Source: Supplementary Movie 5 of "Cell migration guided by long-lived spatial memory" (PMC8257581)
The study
The authors film single, isolated MDCK epithelial cells on narrow adhesive lines for many hours and analyse their trajectories, asking what determines how cells move along the line. Cells are treated with mitomycin C beforehand to prevent division.

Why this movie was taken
It compares two substrates. Both are 20 µm wide straight tracks of fibronectin, micro-contact printed on a PDMS-coated surface; the area outside is passivated with Pluronic. Top strip, labelled Control: a freshly printed track. Bottom strip, labelled "Conditionned": a track first covered for about 12 h by a dense batch of cells, which were then detached with EDTA and rinsed off before new, sparse cells were seeded. Phase contrast, no fluorescent marker; the tracks run horizontally. The top strip is shorter and padded with black on both sides. The printed clock (h:min) runs from 00:00 to 15:06, consistent with one frame every 6 min (152 frames). Scale bars 100 µm, one per strip.

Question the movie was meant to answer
How do the shape and movement of a cell along the track compare between the control and the conditioned substrate?

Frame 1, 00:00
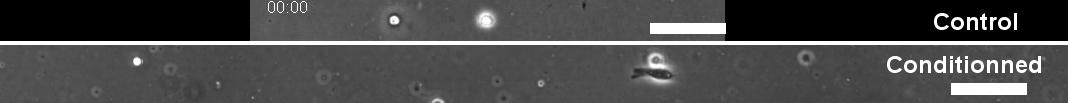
Single MDCK epithelial cells, kept from dividing by mitomycin C, are confined to 20 µm fibronectin tracks, so each cell can essentially only extend and move two ways. Integrins bind fibronectin and couple it to actin. Rac- and Arp2/3-driven lamellipodia push at an end, while myosin II contracts and retracts the other. A lone cell migrates persistently only if one end dominates; two competing ends should make it stall or reverse.

The experiment asks whether the track itself biases that competition. Earlier cells on the conditioned track may have left matrix, adhesion remnants or membrane, or remodelled the fibronectin; phase contrast cannot show such a deposit, so only cell behaviour can report it.

At the start, the two substrates hold cells in different states. On the control track, the larger bright body is probably a rounded, barely spread cell, its thickness giving the strong halo; the smaller one could be a cell or debris. On the conditioned track, one cell is already flat, phase-dark and elongated to roughly 50 µm along the track, with a rounded body touching it. Earlier spreading would fit a more adhesive surface, but a different time since seeding could explain it equally well. One frame cannot show polarity or movement.

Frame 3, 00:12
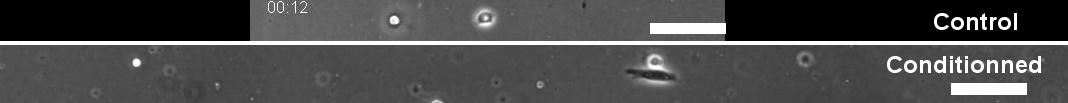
The larger body on the control track is beginning to spread, which supports its being a live, newly attached cell. Its bright, compact profile gives way to a darker, slightly wider body with a bright centre, as expected when a sphere flattens and loses thickness. Underneath, integrins are probably engaging fibronectin and Arp2/3-driven actin is pushing the edge outward. No leading end is evident yet. The smaller body stays round and in place, so debris or a non-adherent cell remains possible.

The conditioned-track cell, already spread, lengthens from roughly 55 to 65 µm in 12 min. Most of the gain is at its left end, where a blunt, forked tip becomes a narrow point, while the right end advances only slightly. Since neither end retracts, this is stretching rather than migration: protrusion is outpacing contraction, and polarity is unresolved. The rounded neighbour still touches it without spreading. The two cells are at different spreading stages, so a substrate effect cannot yet be inferred.

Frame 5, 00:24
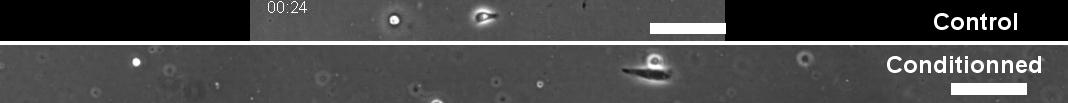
Both cells are breaking symmetry along their tracks. On the control track, the cell has gone from near-uniform spreading to a one-sided shape: a dark, tapered protrusion extends on the side away from the small round body, while the bright, still-thick cell body stays in place. Actin assembly and new adhesions have probably concentrated at that edge, helped by the line blocking sideways spreading. This is a first asymmetry, not yet migration.

The conditioned-track cell has moved from stretching to a small displacement. Its narrow left end advances by roughly 6 µm while the opposite end draws in and blunts by a similar amount, so length stays near 65 µm. Protrusion at one end and retraction at the other suggest front–rear polarity, with myosin II probably releasing the rear, although 12 min cannot establish persistence. The rounded neighbour is left in place, so it is not being towed, and any attachment to this cell is weak.

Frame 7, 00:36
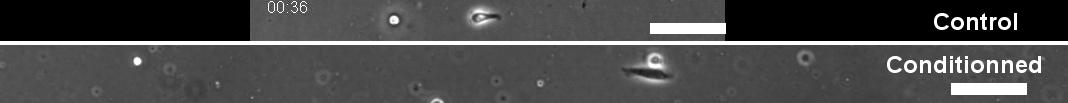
The control cell is still spreading rather than migrating. Its tapered protrusion gains only a few micrometres, while the opposite side of the cell body also advances by about 5 µm, taking the cell from roughly 30 to 40 µm long. A dark rim now surrounds the bright, thick centre, so the body is flattening and its blunt side is probably building adhesions too. The tapered end has therefore not become a dominant front: the other end is pushing outward instead of retracting as a rear.

The conditioned-track cell makes no clear net advance. Its left tip ends almost where it began, and its blunted right end becomes pointed again, leaving length near 65 µm. The small displacement in my previous note was thus not sustained and is weak evidence for front–rear polarity. Both ends probably remain protrusive and adherent, holding the cell in a tug-of-war. Its rounded neighbour remains unspread. Neither track yet supports directed migration.

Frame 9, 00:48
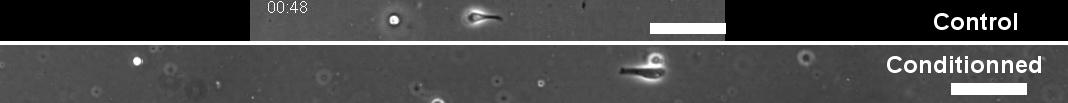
The control cell is shifting its activity to the blunt side, facing the small round body. That broad edge advances about 5 µm and its dark margin widens, while the thick cell body follows by roughly 3 µm. The opposite process narrows into a thin neck and its tip gains only a few micrometres, so the cell is now about 44 µm long. Actin assembly is probably strengthening at the broad edge, with the thin process remaining as an adherent tether. My 00:24 suggestion that protrusive activity had concentrated in the tapered process now looks less likely. It has not retracted, so this is still stretching.

The conditioned-track cell shortens to about 60 µm, mainly because its right end draws in by 8 µm and becomes rounder and thicker, as expected if myosin II contraction outpaces adhesion there. Its left end gains only 2–3 µm and squares off. This again hints at a leftward front, but the last such bias reversed within 12 min.

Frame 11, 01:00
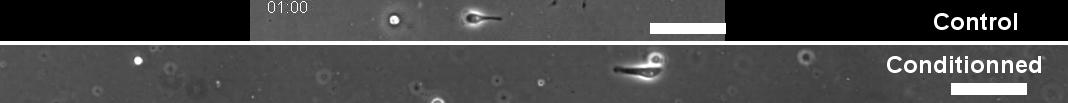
The conditioned-track cell now keeps the same polarity for a second interval, its first bias not to reverse within 12 min. Its left tip advances steadily, by about 7 µm in total, and narrows again, while the rounded right end follows by only 3–4 µm, so the cell lengthens to about 65 µm. Actin-driven protrusion at the left probably leads, with the adherent, thicker rear yielding more slowly to myosin II contraction. In the previous interval the rear moved most, so front and rear seem to be taking turns, an inchworm-like advance. The rounded neighbour stays in place as the cell's rear draws past it. Two intervals still cannot establish persistence.

The control cell changes little. Its broad side and thick body creep perhaps 2–3 µm further toward the small round body, while the tip of the thin process stays put. That fits an anchored process being stretched by a slowly advancing body, but without rear release the cell is not yet migrating.

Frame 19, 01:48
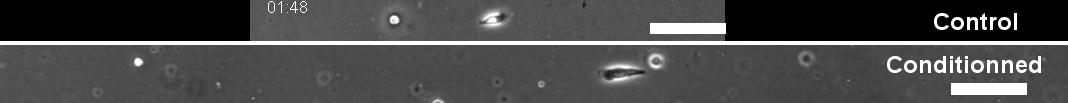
The control cell reverses polarity. The process I called an anchored tether retracts by about 14 µm between 01:06 and 01:18, while the side facing the small round body edges forward. That side then thins into a tail as the opposite end broadens and shows a faint, flat margin, probably a new lamellipodium. Between 01:30 and 01:42 the tail retracts by roughly 25 µm, consistent with myosin II contraction breaking weak rear adhesions. The cell ends shorter, with a thick, bright body, about 20 µm further from the round body: its first real translocation, but after a switch of front.

The conditioned-track cell keeps its polarity. It stretches to about 80 µm by 01:18, then its rear draws in, so both ends finish roughly 20 µm further on and it pulls clear of its rounded neighbour. This supports extend-then-retract movement. Its front is now broad and its rear tapered, suggesting better-established polarity. One cell per track cannot yet show a substrate effect.

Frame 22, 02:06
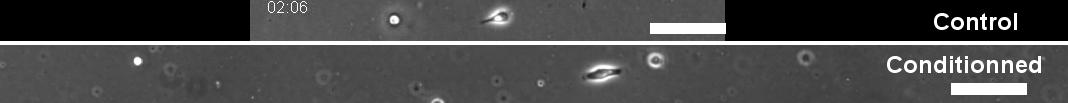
The conditioned-track cell completes another extend-then-retract cycle. Its left front, with a thin flat margin ahead of the thick body, advances fairly steadily by roughly 20 µm, while its rear comes in faster, by about 20 µm in each of the first two 6 min steps. The cell shortens from about 60 to 35 µm and its trailing body turns bright and thick at 02:00, as expected if myosin II contraction strips rear adhesions and the released cytoplasm piles up. By 02:06 it is flat and about 50 µm long again. The trailing end contributes to this, pushing back out by 7–10 µm as a dark, blunt tip, so it is not yet a passive rear and could still compete. Net movement nevertheless remains leftward.

The control cell keeps its new polarity but barely travels. Its broad end creeps about 5 µm further from the round body while a slender tail, probably still adherent, trails behind. This is too little to call persistent.

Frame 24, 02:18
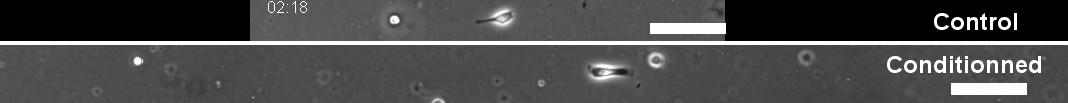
The conditioned-track cell appears to be reversing polarity. Both ends first push outward, stretching it from about 50 to 60 µm. By 02:18 the left end, until now its front, has drawn back by roughly 10 µm, while the right end keeps advancing by about 6 µm per step as a dark, flat process. The thick body, bright and compact again, now sits close to the left end, leaving that end looking more like a rear. The former trailing end has therefore probably built enough actin-driven protrusion and adhesion to win the tug-of-war, with myosin II pulling in the opposite side. The body itself has made little net progress, so this is a switch of front, not yet migration back.

The control cell stretches from about 40 to 50 µm: its body creeps a few micrometres further from the round body, while its tail tip lengthens by a similar or slightly larger amount the other way. The tail therefore now looks weakly protrusive, not just passively trailing.

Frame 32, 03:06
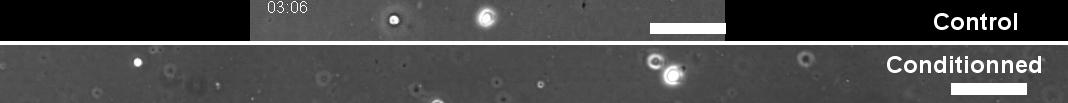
The conditioned-track cell completes its reversal and travels back to about its starting region: its body moves roughly 90 µm in 48 min, past the rounded neighbour, which stays put. The new front opens into a broad, flat margin by 02:36, probably a lamellipodium, while the old front becomes a tail that retracts by 02:48. A dark margin still leads the thickened body at 03:00. By 03:06 the cell is compact and bright, about 30 µm long, so contraction has probably outpaced spreading.

The control cell also reverses, but without sustained travel. Its tail shortens, then broadens by 02:36; within 6 min the opposite end collapses and the cell rounds up about 20 µm nearer the small round body. It goes a few micrometres further, holds still until 03:00, then has slipped about 8 µm back the other way by 03:06, still round, so rounding does not stop it moving. With division blocked, weak adhesion overcome by myosin II contraction is more likely than mitotic rounding. Both cells can therefore reverse, but the conditioned-track cell makes the longer runs so far.

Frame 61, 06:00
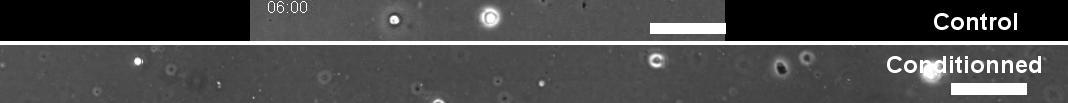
The conditioned-track cell keeps the polarity it gained at its reversal and makes a sustained run, ending about 365 µm beyond its rounded neighbour on track it had not crossed earlier in this movie. It alternates between two forms on the way. Stretched to 70–90 µm (03:30–03:48 and 04:42–05:42), it averages about 1.5 µm/min; at 05:12 it has dark processes at both ends, and its rear draws in by about 25 µm by 05:24. Compact, with dark protrusions ahead of a bright body (03:54–04:36, and again from 05:54), it makes 2.5–3.5 µm/min. It is thus fastest when its rear is gathered in, as expected if myosin II contraction releases rear adhesions without erasing polarity.

The control cell has begun a regular oscillation. Mostly rounded, it shuttles over about 50 µm at up to 3 µm/min, turning at the end farther from the small round body at 03:24, 04:12, 05:06 and 05:48, so it returns every 42–54 min with almost no net displacement. It can therefore move but not hold a direction. Earlier cells' deposits could provide adhesion ahead of the conditioned cell, whereas the control cell may be confined to its own footprint; neither deposit is visible.

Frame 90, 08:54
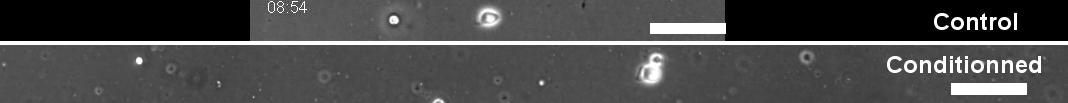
The conditioned-track cell reverses once and then holds its new direction, while the control cell turns eight times. The conditioned cell slows and turns near 06:20, about 415 µm beyond its rounded neighbour; nothing visible accounts for the turn. It then runs back about 420 µm at 2.5–3 µm/min, compact throughout, with small dark protrusions at its front. At about 07:45 it overruns a dark particle that had settled in its path, which is then gone from that spot, carried off or dislodged, and by 08:54 it passes the neighbour without stopping. The control cell is as fast at its peak (about 3 µm/min) but shuttles over 45–50 µm in the same region as before, turning about every 21 min.

Its motility machinery therefore works; what it lacks is stable polarity beyond that stretch. Turning near the same limits strengthens the idea that it is confined to its own footprint, although an intrinsic polarity oscillator could also produce this. Since both cells move fast while compact, my 03:06 reading of rounding as weak adhesion overcome by contraction looks doubtful; this is probably a motile shape with a small lamellipodium.

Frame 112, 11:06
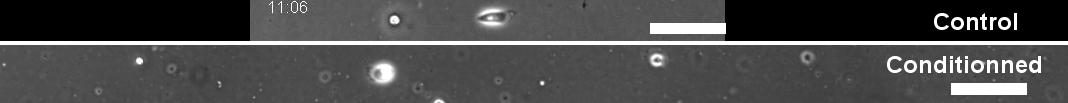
The conditioned-track cell keeps one polarity throughout: it leaves its rounded neighbour and runs about 355 µm in 132 min, well past its early excursion on that side and onto track it had probably not visited in this movie. Its speed does not drop there (about 2.5 µm/min before 10:18, 3 µm/min after). Small dark protrusions, probably lamellipodial, sit ahead of the compact body at 10:18, supporting the view that this rounded shape is motile. Self-laid footprint alone cannot explain such a run; deposits from earlier cells could.

The control cell still shuttles over roughly 40–45 µm, turning at alternate ends near 09:06, 09:30, 09:54, 10:24 and 10:48. It is increasingly spindle-shaped, and its tapered rear switches ends with direction, so front and rear really swap. At 1.5–1.8 µm/min between turns it is now slower than the conditioned cell and than before, and its returns lengthen to about 54 min. The stretch has not widened, which fits confinement, but the similar spacing of turns leaves an intrinsic oscillator possible.

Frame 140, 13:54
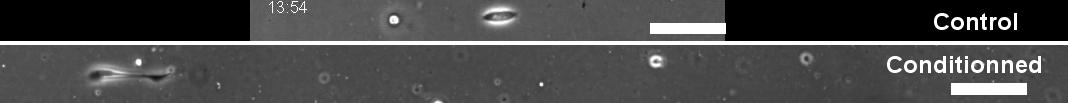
The conditioned-track cell, tracked without a break, holds its direction but changes shape. From 11:06 to 13:06 it covers another 300 µm or so of track new to this movie, ending nearly 700 µm from its rounded neighbour. From 12:54 its rear pushes about 30 µm backward as a thin dark process while the front slows, so the compact body becomes a spindle about 95–135 µm long, the longest yet. Persistence therefore does not depend on the rounded form, but a second active end costs speed: the front advances at about 1.5 µm/min until 13:48, then almost stalls. The rear draws in by about 40 µm by 13:36, re-extends by 15 µm, then retracts again. The dark swelling along it is probably flattened, adherent cytoplasm still competing with the front.

The control cell loses its regular swing. From 11:12 to 12:48 it turns every 18–24 min but over only 10–20 µm, staying at the end farther from the small round body, and at 11:42 both ends protrude at once, stretching it to about 70 µm. It then makes one full excursion, turning near 13:15: its front extends by nearly 40 µm while the rear holds, then the rear comes in by about 27 µm. Extension and rear release therefore work on both substrates, but the control cell remains in its old stretch.

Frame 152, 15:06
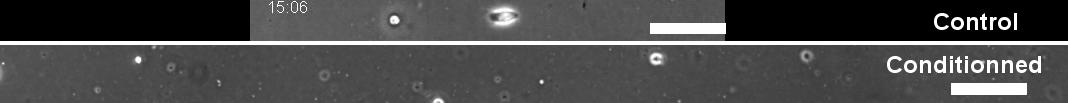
The conditioned-track cell resolves its front–rear competition and runs on. By 14:18 its long rear has come in by about 95 µm while the front gained 45 µm, leaving a bright body behind a dark leading process. The body then absorbs this process and the compact cell travels at 2.5–3 µm/min, faster than as a spindle, until it leaves the field. This supports rear adhesion as the earlier brake, with myosin II contraction probably releasing it. The cell exits about 860 µm from its rounded neighbour, so this run's length is a lower limit.

The control cell rounds up at the end of its stretch at 14:12, then switches front and extends its end nearer the small round body by about 20 µm until 14:36, when the opposite end pushes out again. The first end collapses by nearly 30 µm, the cell rounds up a second time by 14:54, and at 15:06 it pushes out again. Its centre stays within about 20 µm.

Both cells thus stretch, round and reverse, but only the conditioned one makes long runs. Deposits from earlier cells are a plausible cause, though one cell per track cannot prove it.

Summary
Each isolated cell migrates when actin-driven protrusion dominates at one end while the other end is released, probably by myosin II contraction. When both ends protrude and adhere, the cell stretches without travelling. In a companion recording of an oscillating cell, PBD-YFP, a reporter of active Rac, is mostly brighter at the leading end and switches ends with direction.

The control cell spread from 00:12, first translocated at 01:48 after switching front, and rounded up by about 02:40. It then shuttled over roughly 40–50 µm, returning about every 47 min until around 11:00. From 11:12 to 12:48 it lingered at the end farther from the small round body, making short swings, and cycled irregularly after that, still in the same stretch at 15:06.

The conditioned-track cell advanced by extending and retracting until 02:06, reversed at about 02:18, and ran to about 415 µm beyond its rounded neighbour. It reversed again near 06:20, passed the neighbour by 08:54 and kept going, slowing as a long spindle near 13:06–13:54. It left the field by 15:06, about 860 µm beyond the neighbour on the other side.

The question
The movie answers this partly. The difference in movement is clear: the control cell oscillates within about 50 µm, turning more than twenty times, whereas the conditioned-track cell spans about 1.3 mm with two reversals (02:18, 06:20). Their top speeds are similar, about 3 µm/min, so directional persistence differs most.

Shape differs less consistently. Both cells switch between compact and elongated, though the conditioned-track cell stretches further (95–135 µm against about 70 µm).

Its run past its own earlier limit without slowing (11:06) favours deposits from previous cells over its own footprint. Such an effect has precedent: fly hemocytes lay down laminin that makes their own protrusions more persistent (PMC5695906). No deposit is visible here, and one cell per track cannot establish cause. Control cells also vary: another in a companion movie stays in place and slowly lengthens.

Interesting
The control cell's returns are strikingly regular, 42–54 min apart from about 03:20 to 11:20. Reversal at footprint edges and an intrinsic polarity oscillator could both do this. A 67 h recording of the same cell helps: its range later grows about threefold while returns lengthen to 4 h or more. That argues against a fixed-period clock and fits a slowly widening footprint, although the cell also lengthens and slows. Pre-made footprints of different lengths, and labelling of fibronectin and secreted matrix, would test whether turns occur at deposit edges. The two movies' scale bars differ twofold; sizes here use this movie's bar, which keeps a spread cell within its 20 µm track.

The conditioned-track cell is faster compact (about 2.5–3 µm/min) than stretched beyond about 60 µm (about 1–1.5 µm/min), and speeds up after its rear comes in, as near 03:54, 05:54 and 14:24. Rear adhesion may be the brake; I am moderately sure, from one cell. Paxillin imaging, traction force measurement and mild myosin II inhibition could test this.

The conditioned-track cell passes its rounded neighbour repeatedly without turning back. This says little about contact: the neighbour's centre lies about 17 µm from the cell's path, beyond the track's 10 µm half-width, so it is probably beside the track, and it may be dead. Encounters between two spread cells would tell.

